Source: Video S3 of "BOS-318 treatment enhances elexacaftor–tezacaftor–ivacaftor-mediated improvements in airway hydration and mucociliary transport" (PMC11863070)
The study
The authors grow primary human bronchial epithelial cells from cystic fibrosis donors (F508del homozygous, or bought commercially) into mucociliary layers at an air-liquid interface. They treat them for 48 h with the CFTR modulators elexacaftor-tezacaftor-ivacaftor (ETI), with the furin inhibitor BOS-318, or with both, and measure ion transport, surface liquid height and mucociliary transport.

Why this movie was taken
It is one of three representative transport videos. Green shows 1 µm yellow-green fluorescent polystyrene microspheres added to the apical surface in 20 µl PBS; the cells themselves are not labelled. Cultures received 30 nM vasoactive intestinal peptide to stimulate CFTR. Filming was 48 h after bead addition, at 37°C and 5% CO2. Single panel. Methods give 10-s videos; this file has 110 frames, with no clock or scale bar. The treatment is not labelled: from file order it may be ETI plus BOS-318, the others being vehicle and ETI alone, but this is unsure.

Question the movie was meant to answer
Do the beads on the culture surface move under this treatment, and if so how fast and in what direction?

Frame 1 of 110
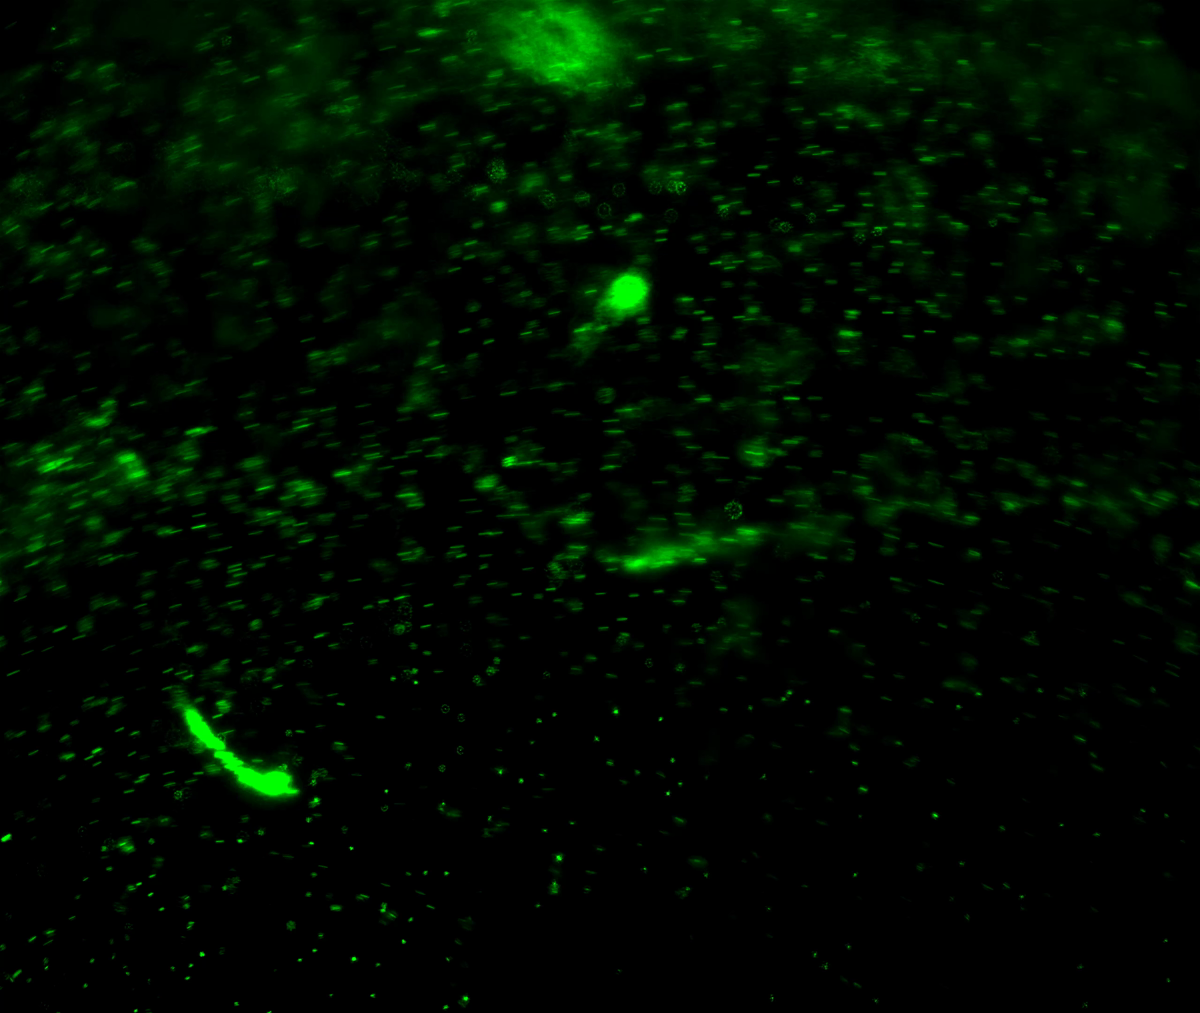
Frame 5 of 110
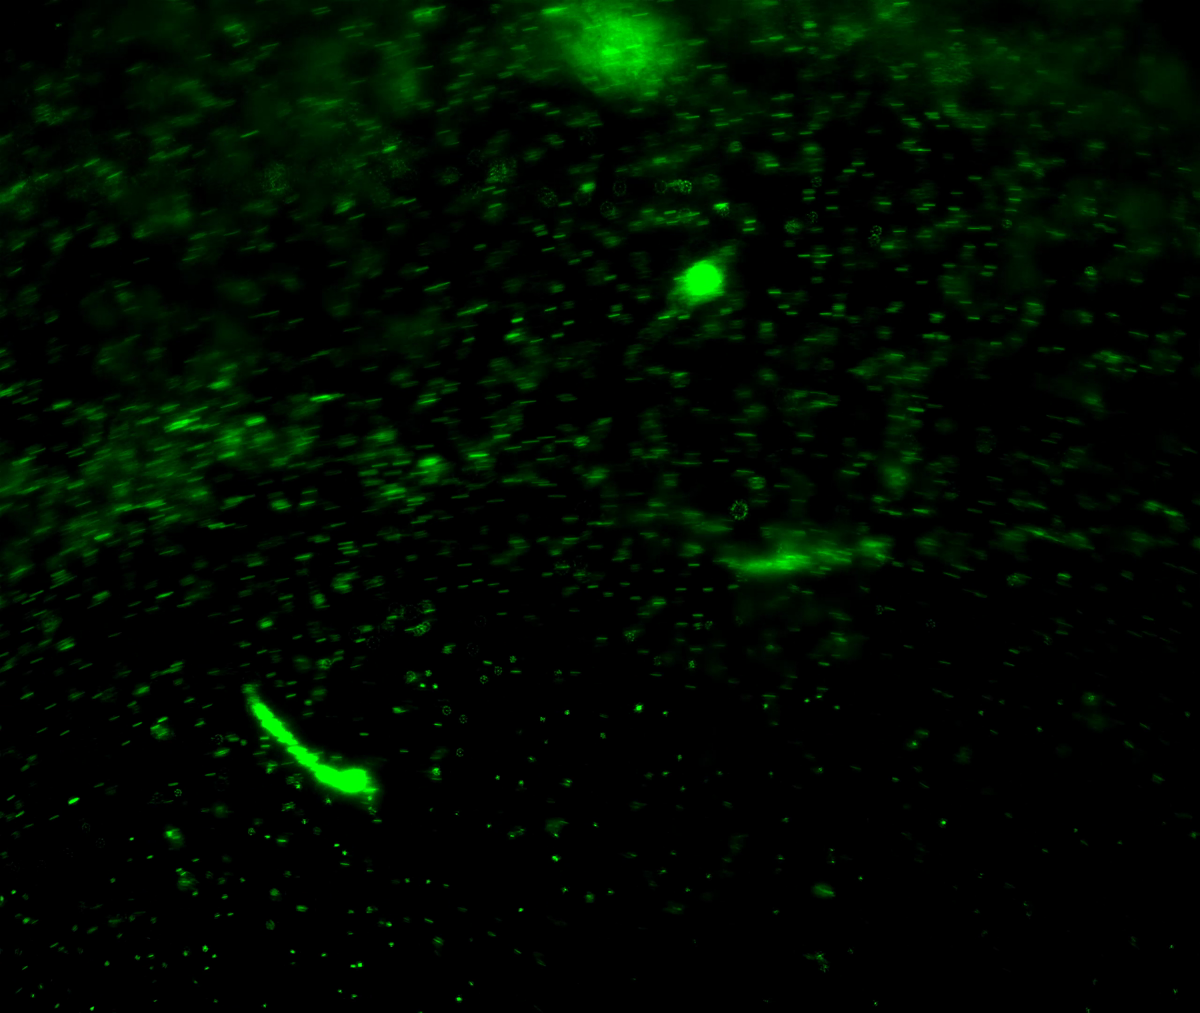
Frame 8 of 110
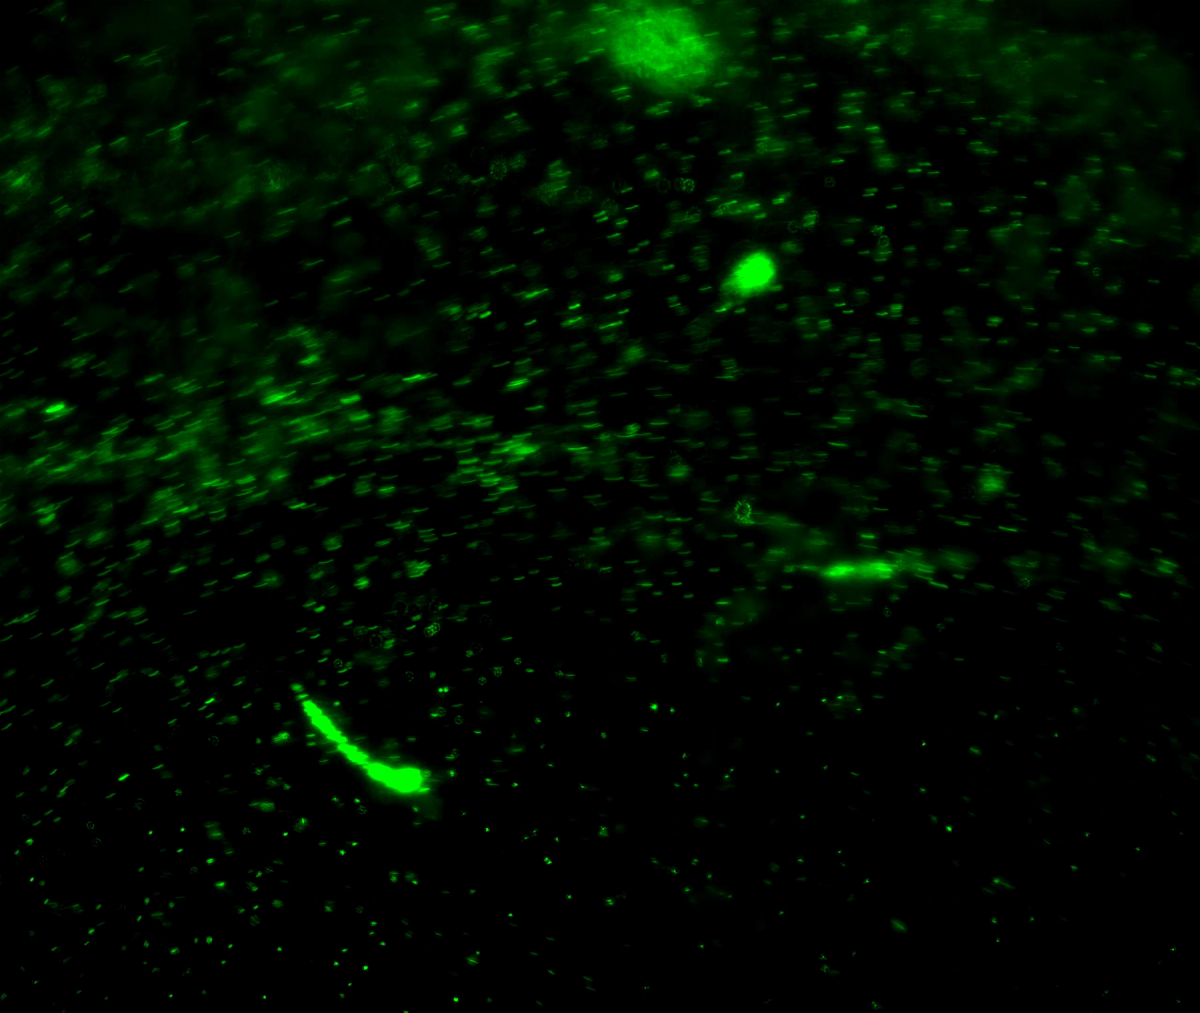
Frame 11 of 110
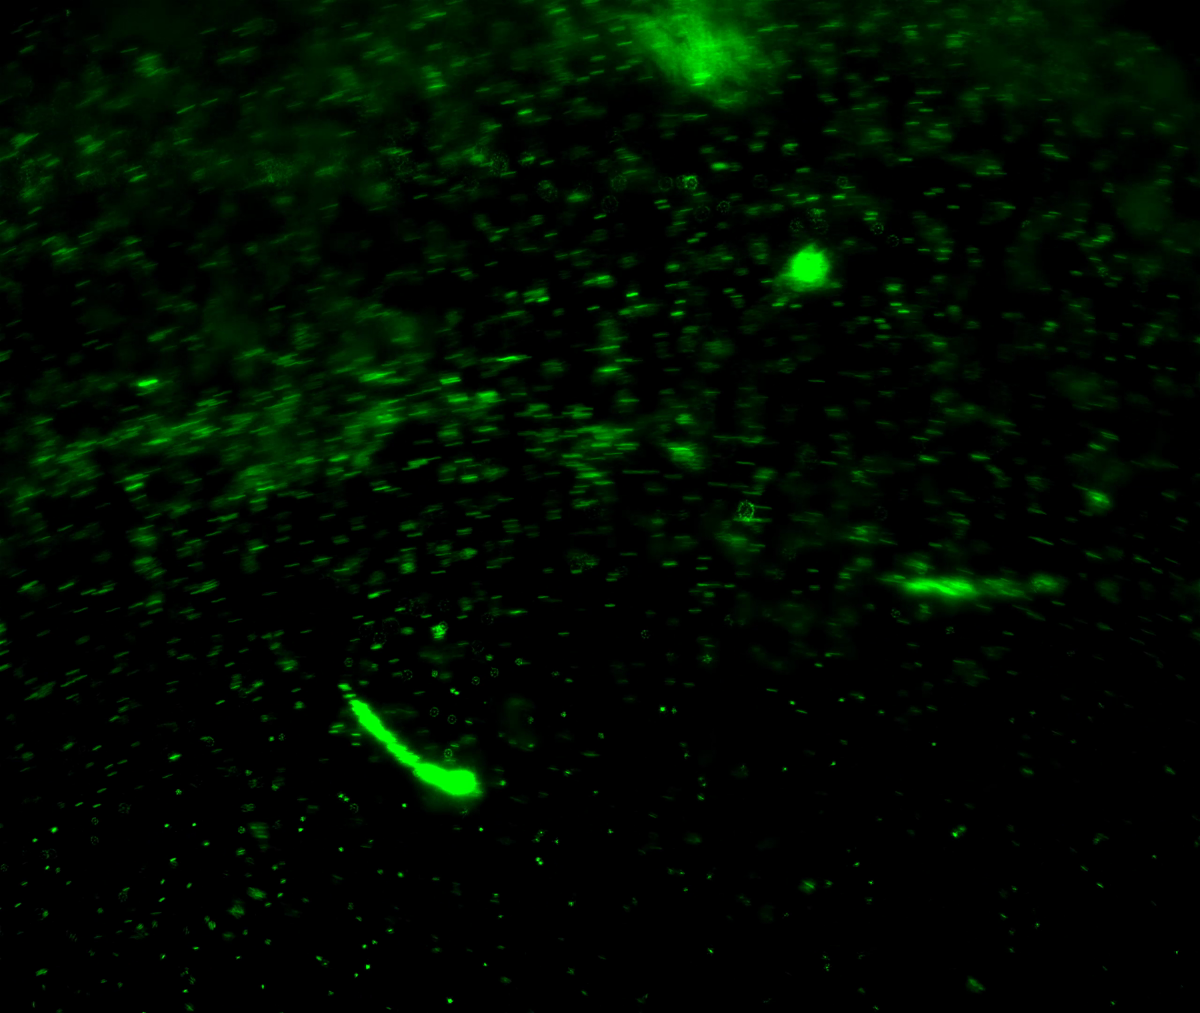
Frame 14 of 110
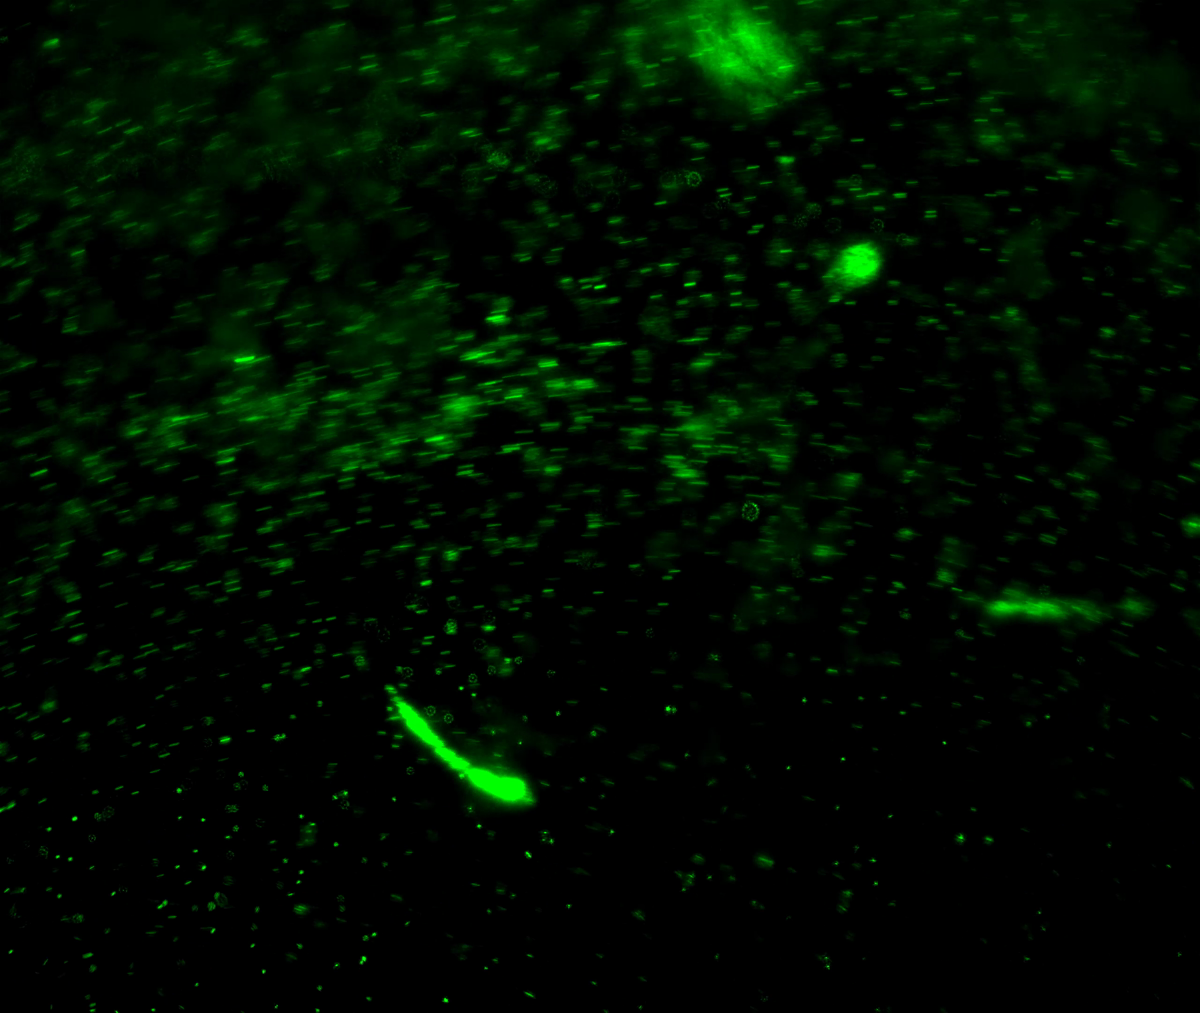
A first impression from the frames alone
The two strands change length in the opposite sense to that expected from outward-increasing shear. Seen: the first strand lies with its inner end forward and its outer end behind, and lengthens by over a third by frame 35, with the inner end outrunning the outer end at first. The second strand tilts the other way, outer end forward, yet its end-to-end length stays the same or falls slightly as it bows. Established mechanics: if speed rises outward, a line with its outer end behind should shorten until it stands across the flow, and lengthen only after passing that position. The notes' explanation that shear drew out the first strand therefore has the wrong sign. Inference: the first strand was tilted in depth and rotating into the focal plane, was brightening past a visibility threshold, or met a local stretch along its path, perhaps with its head in a faster height.

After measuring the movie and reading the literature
Two mucus strands change length; one explained
On a cystic fibrosis airway culture one bead-coated strand lengthens by about a third and another shortens slightly; the nearby flow explains the slight shortening once its curving and squeezing are counted, but the cause of the lengthening could not be settled.

First, what failed. I tested whether flow measured from loose beads explains both strands. For the first strand it does not hold up: when beads are separated into slow and fast layers without a speed cut, 0 of 3 fits predict lengthening. Fits that drop slow beads predict it in 9 of 12 cases, but dropping slow beads itself weakens the speed gradient. The cause of that strand's lengthening stays open.

What is seen. Dense bead-coated strands, presumably mucus, travel along an arched path over a culture treated with ETI plus BOS-318. The first strand gains about 40% in length by frame 37 at three brightness thresholds and about 30% between its tip bead and its head, and its thin middle becomes beaded. Its inner end leads at first, 18.4 against 16.8 px/frame. The second loses about 8% between landmarks, though it lengthens briefly in frames 81-90. So the reader's observation is confirmed in 2 of 2 long strands.

What the flow explains. Stretch along a line depends on the speed gradient across the stream, on streamline curvature, and on spreading or squeezing. A rigidly turning disc has speed rising outward and stretches nothing. For the second strand, 15 of 15 estimates of the total are negative, -0.05 to -0.13 in log length, against -0.05 to -0.09 seen. The speed gradient alone would lengthen it, as the reader argued; curvature and squeezing outweigh it. Its shortening is therefore not odd.

For the first strand the reader's point survives: the speed gradient has the wrong sign. Of the reader's alternatives, a head riding in faster fluid fits best. The head moves at 19 px/frame beside fast beads at 13, and the strand does not turn with the fitted flow. That is inference: no height was measured, and few fast beads lie near the head. Local in-plane extension and tilt into focus remain possible; tilt would need more depth than the mean liquid layer, on a guessed pixel size.

Two shorter strands do not settle it: one agrees near zero, one has the opposite sign while fading from view. The vehicle and ETI movies, 0 of 2, have no such strand, so treatment cannot be judged.

The paper reports mean bead speed only; all figures and both supplement pages were viewed. Ciliary stretching of anchored mucus strands is known in pig airways, and rigid-body swirls in cultures. What is left is modest: two free strands' length histories in one movie, one of them explained.

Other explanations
For S1. In-plane extension of the fast layer: 9 of 12 speed-cut estimates positive, best match at cut 10-12 and radius 130-200; but 0 of 3 without a cut, and small-radius frames 13-22 disagree in sign between cuts. The mixture may itself take in intermediate beads (fast SD 1.3-2.6 px/frame), so it does not disprove it. 0.25.
Tilt into the focal plane: no depth data. Against: needs about 145 px of starting depth, some 60-90 um at an inferred 0.43-0.65 um/px, above the mean 52.7 um liquid height; edges at frame 1 similar at both ends (8.8, 7.2 px). Pixel size is a guess, the strand is saturated and liquid height varies. 0.18.
Brightening past threshold: summed brightness rises about 20%, but three thresholds and landmarks agree on a gain; may add part of it. 0.05.
Elastic relaxation inside the strand: untestable. 0.07.
For S2. Threshold or tilt change: landmarks shrink by 8%, and tilt cannot be excluded. 0.2.

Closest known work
Nearest: PMC9060506 (opened, keyword passages): pig airways, cilia stretch gland mucus strands, which break or recoil in CF. Same: strands lengthening under ciliary transport. Differs: there strands are anchored at gland ducts; here both ends travel freely on a culture, and length is set against strain from nearby beads.
PMC5799192 (opened): swirls on bronchial cultures, often rotating as a rigid body. Differs: no deforming strands.
PMC4975472 (opened): swirl model, speed about linear with radius and with height. Differs: no strands.
PMC13585127 (abstract only): mucin filaments in an extensional rheometer.
Left as new: only the measured length histories of two free strands and the strain match for one of them.

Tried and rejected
Against my first reading: S1 strain changes sign with bead selection and radius; its permutation null (SD 0.009-0.014) tests chance only, not mixing of layers. 
Short strand 3 (frames 1-16): shortens 0.018-0.038 per frame where flow gives +0.005±0.005, opposite sign; but it fades through the threshold, so it is not a clean failure. Short strand 4: +0.001 to +0.004 per frame, flow +0.001; agrees but near zero. Counting all four strands, sign agrees without a selection choice in 2 (S2, strand 4), disagrees in 1 (strand 3), depends on selection in 1 (S1).
Correlation flow maps mix layers near S1. Automatic S1 gap tracking merged gaps and was dropped. Edge sharpness is a weak tilt test because of saturation and haze.
Missing: fast volumetric imaging for bead and strand height, and a pixel size; neither can be run on this file.

